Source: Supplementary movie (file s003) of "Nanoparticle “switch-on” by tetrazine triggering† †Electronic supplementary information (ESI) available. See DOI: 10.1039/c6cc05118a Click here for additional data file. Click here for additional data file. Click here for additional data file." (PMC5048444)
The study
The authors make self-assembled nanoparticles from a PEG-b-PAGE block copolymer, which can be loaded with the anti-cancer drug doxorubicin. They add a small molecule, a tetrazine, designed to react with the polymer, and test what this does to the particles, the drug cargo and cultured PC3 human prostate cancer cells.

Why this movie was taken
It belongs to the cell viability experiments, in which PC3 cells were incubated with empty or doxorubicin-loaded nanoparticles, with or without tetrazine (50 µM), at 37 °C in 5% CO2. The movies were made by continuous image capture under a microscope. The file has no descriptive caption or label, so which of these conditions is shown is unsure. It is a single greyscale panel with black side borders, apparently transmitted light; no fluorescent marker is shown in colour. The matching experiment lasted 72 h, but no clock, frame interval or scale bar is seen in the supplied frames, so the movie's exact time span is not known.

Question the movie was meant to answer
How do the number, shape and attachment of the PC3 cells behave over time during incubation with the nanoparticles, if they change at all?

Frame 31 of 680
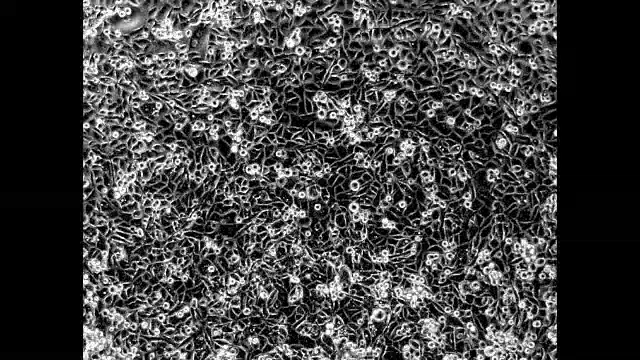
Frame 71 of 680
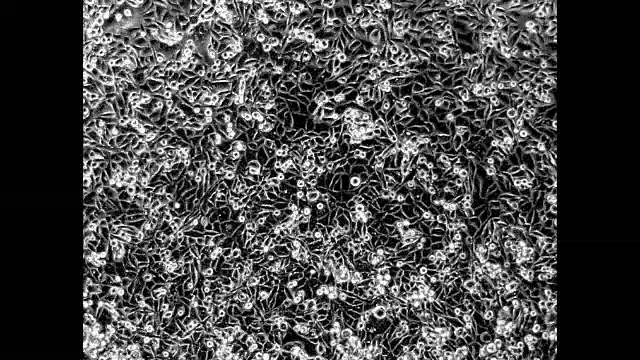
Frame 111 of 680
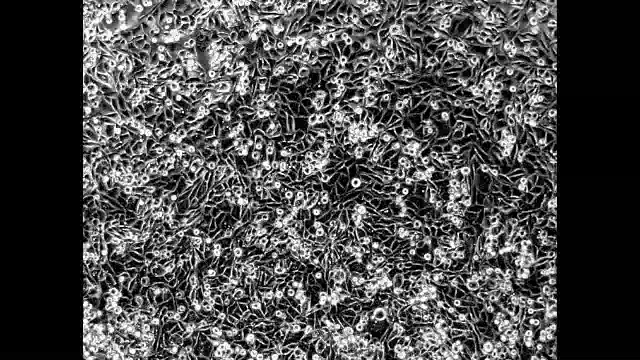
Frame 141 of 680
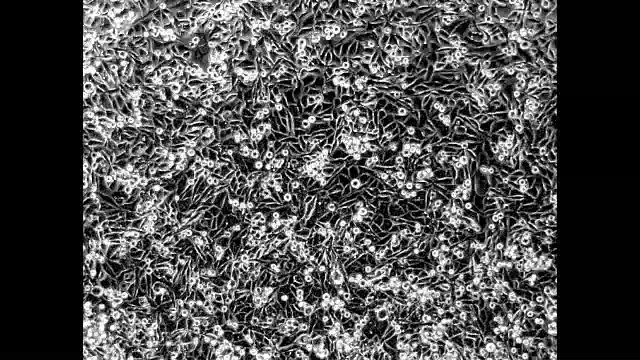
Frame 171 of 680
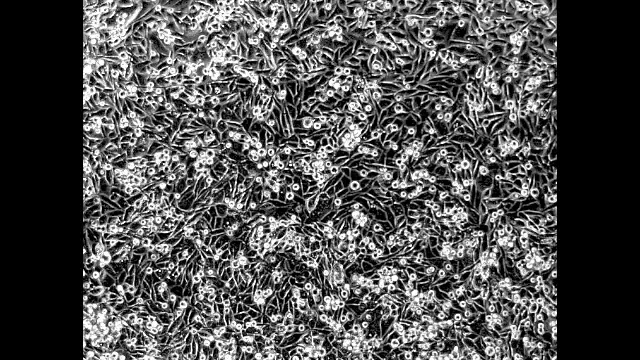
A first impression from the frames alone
The opening that never closes lies where a very large round cell lost its rim, so it may be a flattened giant cell or a repellent footprint. Seen: an unusually large round cell sits here from frame 20 to about 136, dims by 141 and has no bright rim by 155. From about 191 a dark, finely speckled patch occupies nearly the same place and lasts to 677, shifting only slightly, while neighbours line its edge without covering it. Other openings close. Established: very flat cells can look dark and granular in phase contrast, and PC3 can form polyploid giant cells under genotoxic stress. Inference: the patch may not be bare plastic. It could be the flattened giant cell, or residue from that cell which others avoid. The notes treat the opening and the cell's loss mainly as separate events.

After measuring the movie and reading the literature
Dark gap formed before giant cell vanished
A dark gap in a crowded layer of prostate cancer cells lies where one unusually large round cell was lost, but the gap was already open beside that cell several images earlier, so the cell's disappearance did not create it.

What lies in the patch could not be tested: no membrane, DNA or interference-reflection image exists. What can be tested is the order of events, and it goes against the proposed story that a giant PC3 cell lost its roundness and left, or became, the dark patch. This concerns one patch and one cell in one movie.

The file holds 68 distinct images, each repeated for ten frames, stable to under 3 px, probably one per hour. The large round cell keeps a continuous rim in all 15 images from 9 to 149 and has lost it at 159.

The opening was already there. The place just below the cell darkens from frames 59-79 and is dark in 8 of 8 images from 79 to 149, while the cell above is intact. After the cell goes, its own site darkens gradually to about 289, while the earlier place is refilled by small round bodies and cells. Later the opening reshapes again and has two lobes. Tracking breaks it into two pieces, so even its continuity is partly judged by eye.

Does losing a large round cell generally leave a gap? Of 18 large rings followed and lost, 0 left a persistently dark site by the set threshold, and only 2 had a dark gap beside them beforehand. The cell in question was the only one with any later darkness (43% of images), so a special link here is not excluded, but it is a single case.

A fixed residue is disfavoured: late speckle at fixed position changes within five images, whereas one static area keeps its pattern. Two other dark areas change too, so this does not identify the material, and some speckle may be compression.

A thin cell in the late patch remains possible. It has a rounded outline and a drifting central dot. A similar dot sat in the early gap, suiting debris. In unstretched images most of the patch is lighter than other dark areas, suiting exposed or thinly covered plastic, but its upper half is not.

Other dark areas also persist late. The second movie shows no match but is a weak control. The paper does not report the event; Figs 4 and S10 are too coarse, and Fig. 3d shows that openings without nuclei occur in these PC3 layers. Nearest opened paper: enlarged PC3 cells after cisplatin, rare in untreated cultures. Survival of this layer suggests little free drug (inference). Best reading: an ordinary persistent opening beside a cell that was then lost, about 70%; its cause is untested.

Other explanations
(1) The giant round cell flattened and IS the patch (about 6%). For: rim lost within one image interval, so fate unresolved; site darkens afterwards; only 1 of 18 lost rings with any later darkness. Against: patch existed while the cell was fully round in 8 of 8 images; no outline spreading from the cell is seen; early patch refills and moves. 
(2) A different thin, flat cell occupies the late patch (about 15%). For: smooth rounded outline after about 549; compact near-central dot that drifts slowly, (370,318) at 489 -> (370,327) at 599 -> (371,320) at 679. Against: no nucleus can be confirmed; similar dot in the early gap beside the intact cell at 139-159; lower half lighter than other dark areas. 
(3) Fixed residue from the lost cell (about 4%). For: early patch texture keeps fixed-position correlation 0.36 at 5 images, but that is before the cell was lost. Against: late texture falls from 0.66-0.70 to 0.04-0.12 at 5 images while static area (282,67) holds 0.70-0.75; early part is entered. Limit: two other dark areas also decorrelate (-0.10, 0.10), so this shows change, not what is changing. 
(4) Codec or contrast artefact as the main cause (about 5%). Speckle may be partly this (blocks obvious at 109); the gap spans many key images and both unstretched images.

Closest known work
Nearest opened: PMC10338627 (passages). PC3 cells become enlarged and non-dividing after cisplatin, grow in 2D area, and occur at low numbers in untreated cultures. Same: PC3, large cells, time-lapse. Differs: no round giant replaced by an uncovered patch. 
PMC13469578 (opened, passages): simulation, citing MDCK on soft gels, of holes that heal or persist in crowded layers. Same: persistent hole. Differs: not PC3, no giant cell. 
PMC6199859 (abstract opening only): flattened giant A549 cells after staurosporine. Differs in cell and drug. 
PMC7810754 (abstract opening only): neighbours seal an apoptotic extrusion site. Differs: sealing occurs. 
Left as new: only one undescribed local case of a gap beside a lost large cell; no new principle.

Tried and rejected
Inscribed-radius ranking: contaminated by black borders. Connected-area measure: regions leak between seeds. First dot tracking: jumped to patch rim; redone in a check. Peak-shift texture correlation: null 0.39, maximum 0.50, so not used beyond short lags. Image-to-image texture stability (0.68 late, 0.51 early, unrelated gaps 0.12-0.20) not taken as a cell, since the codec can carry texture between frames. Base-rate threshold (60% of images dark) also rejects the site in question (43%), so its 0 of 18 is evidence against a general rule, not a sensitive test.

